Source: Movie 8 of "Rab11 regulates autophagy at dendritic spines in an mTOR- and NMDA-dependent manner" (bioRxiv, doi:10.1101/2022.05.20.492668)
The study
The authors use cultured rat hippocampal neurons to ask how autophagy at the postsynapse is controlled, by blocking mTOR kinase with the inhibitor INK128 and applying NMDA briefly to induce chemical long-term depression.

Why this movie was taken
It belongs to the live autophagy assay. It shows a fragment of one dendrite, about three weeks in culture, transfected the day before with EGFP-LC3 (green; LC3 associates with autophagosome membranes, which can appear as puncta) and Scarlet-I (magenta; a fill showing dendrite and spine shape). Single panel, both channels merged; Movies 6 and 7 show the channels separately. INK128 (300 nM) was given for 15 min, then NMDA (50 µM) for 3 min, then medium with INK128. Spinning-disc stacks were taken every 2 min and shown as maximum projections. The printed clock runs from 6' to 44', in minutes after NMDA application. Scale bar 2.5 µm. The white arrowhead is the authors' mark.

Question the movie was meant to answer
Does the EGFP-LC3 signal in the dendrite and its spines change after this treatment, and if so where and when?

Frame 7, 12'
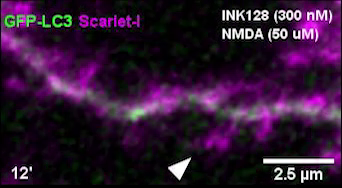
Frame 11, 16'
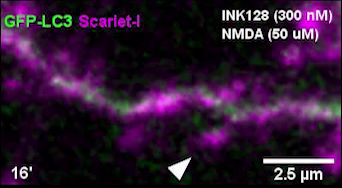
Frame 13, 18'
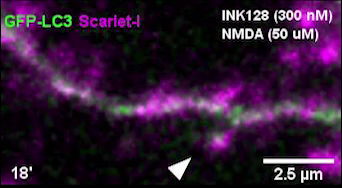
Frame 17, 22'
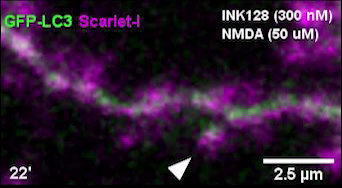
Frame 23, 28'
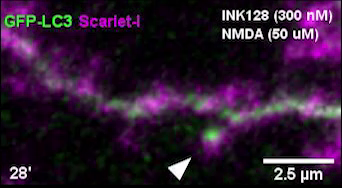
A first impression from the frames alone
LC3 gathers in one spine head in two steps: a weak fluctuating precursor, then a sharp rise in place between 24' and 28'. Seen: the marked head holds Scarlet-I and no clear LC3 spot up to 14', a hint at 16', a pale overlap at 18' that dips at 20' and returns at 22', a compact spot at 24', and a bright punctum at 26' to 28' in nearly the same place. Scarlet-I does not brighten in step. Known: autophagosome membranes recruit lipidated LC3 over several minutes. Inference: a precursor that stalls or fluctuates for about 6 to 8 min before a fast LC3 phase looks more like local assembly in the spine than arrival of a finished autophagosome, which should appear at full brightness between two stacks. The delay of roughly 20 min after NMDA is long, and suggests a slow step between signalling and membrane growth. A small vesicle that enters early and later gains LC3 would look similar.

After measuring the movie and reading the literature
Autophagy marker brightens over minutes in one spine
In one dendritic spine of one treated neuron, a spot of the autophagy marker LC3 brightens over about a quarter of an hour; the measurements do not require two separate steps and cannot show whether the structure was built there or came in from the dendrite.

The marked spine does gather LC3, but this is one spine: 1 of 4 arrowed sites in a single neuron. Integrated LC3 in its head climbs from about 3,800 units at 12' to 34,100 at 28', while its Scarlet-I fill stays flat, LC3 in thin dendrites declines, and two unmarked Scarlet-positive sites nearby show no comparable rise. It is therefore neither a display change nor swelling of the head. From 18' the spot keeps nearly the same place.

The claimed timing is weaker. The first reader saw a precursor that came and went, then a sharp rise at 24' to 28'. The 20' dip is present but about the size of ordinary frame-to-frame scatter. I first explained it by Scarlet beneath the spot falling too, but that correlation depends on the single 18' frame, so the cause of the dip is open. The gain from 16' to 18' is as large as that from 24' to 28' in Movie 6, and a ramp fits better than two steps in every version tried. At the measured noise, however, simulated ramps and two-step courses overlap, and the ratio of spot to neighbouring shaft does rise most at 24' to 28' before levelling off. Two steps are thus not supported, but not excluded. Clipping in Movie 6 from 26' adds to the impression of a sudden bright plateau. The head was not empty at first: a faint spot at 6' fades by 12'.

Other sites do not share one course. Site B brightens late, tentatively; site C appears within a few minutes and is gone by 28'; site D cannot be measured.

The paper already presents this event. Fig. 5B marks the punctum at 22', and the still for Movie 6 is its 18' frame. Most puncta appeared 10-18 min after NMDA, so this one is not late. The authors state that 2 min sampling kept them from telling puncta formed in place from those that arrived, and that limit holds here. Brightening in place argues against a finished autophagosome entering at 26', but not against a small vesicle entering at 16' and growing. Their later summary says both routes occur. In axon tips LC3 puncta enlarge over about three minutes; whether spines are slower cannot be settled from one spine.

Verdict: a real LC3 rise, already shown in the source paper. Its two-step kinetics and its local origin are untested. Faster imaging with an early autophagy factor, lipidation-dead LC3 and single-treatment controls would decide.

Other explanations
(a) True two-step assembly, stalled precursor then fast LC3 loading. Worse BIC in all versions, but simulations at measured noise overlap and the spot/shaft ratio rises most at 24' to 28'. About 0.2.
(b) A small vesicle enters by 16' to 18' and then gains LC3, or several arrive in turn. The paper reports shuttling between spine and dendrite, site C shows a spot that comes and goes, and 2 min sampling would miss entry. Position is stable afterwards. About 0.4; compatible with a gradual rise.
(c) A constant spot moving into focus. Maximum projections and flat head Scarlet argue against it; the neighbouring shaft LC3 rises after 34', so late brightening may be partly focus. About 0.05 for the whole rise.
(d) EGFP-LC3 aggregate. Weak promoter and rejection of high expressers; no lipidation-dead control for this event. About 0.15, not exclusive.
(e) Re-growth of the faint 6' spot, which sits a few pixels away and fades by 12'. About 0.15, not exclusive.

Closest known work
Nearest: the source preprint (opened), which shows the same spine and event. Left as new: only an approximate single-spine intensity course, n = 1.
PMC11864627 (opened), same group's summary: puncta can arrive at the spine but also emerge in situ; no kinetics.
PMC6634969 (opened in part): in axon tips GFP-LC3B puncta enlarge over about 3 min; stalled events keep ATG13 and lack LC3B. Same gradual gain, different compartment and speed; its stall is LC3-negative, unlike a fluctuating LC3 spot.
PMC8143212 (opened in part): ATG13 has a single peak in nonselective autophagy and repeated waves in mitophagy; not LC3 in spines.
PMC8814153 (opened in part): LC3 puncta increase in dendrites 15 min after LTD induction, and small apparently unsealed vesicles lie in spine heads; fixed cells and EM.
PMC5896254 (opening of abstract only): RAB11A compartment as assembly platform.
PMC10916872, the published version: not readable.

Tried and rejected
The first Movie 6 peak search was cut off at row 137 and was redone. The first Movie 5 search caught the shaft; in the narrowed one, 8', 12' and 14' are still at the window edge and only upper limits. The first windows for sites C and D missed the spots; C was recovered and D was not. The first site B series and a filtered one caught the saturated shaft edge, and the series in a check is also partly affected, so B is tentative. The argument that the dip follows Scarlet under the spot is withdrawn as main evidence, since it depends on the 18' frame. Scarlet under the spot is a poor divisor at 32' and 36'. Display-scaled, compressed movies give relative intensities only.

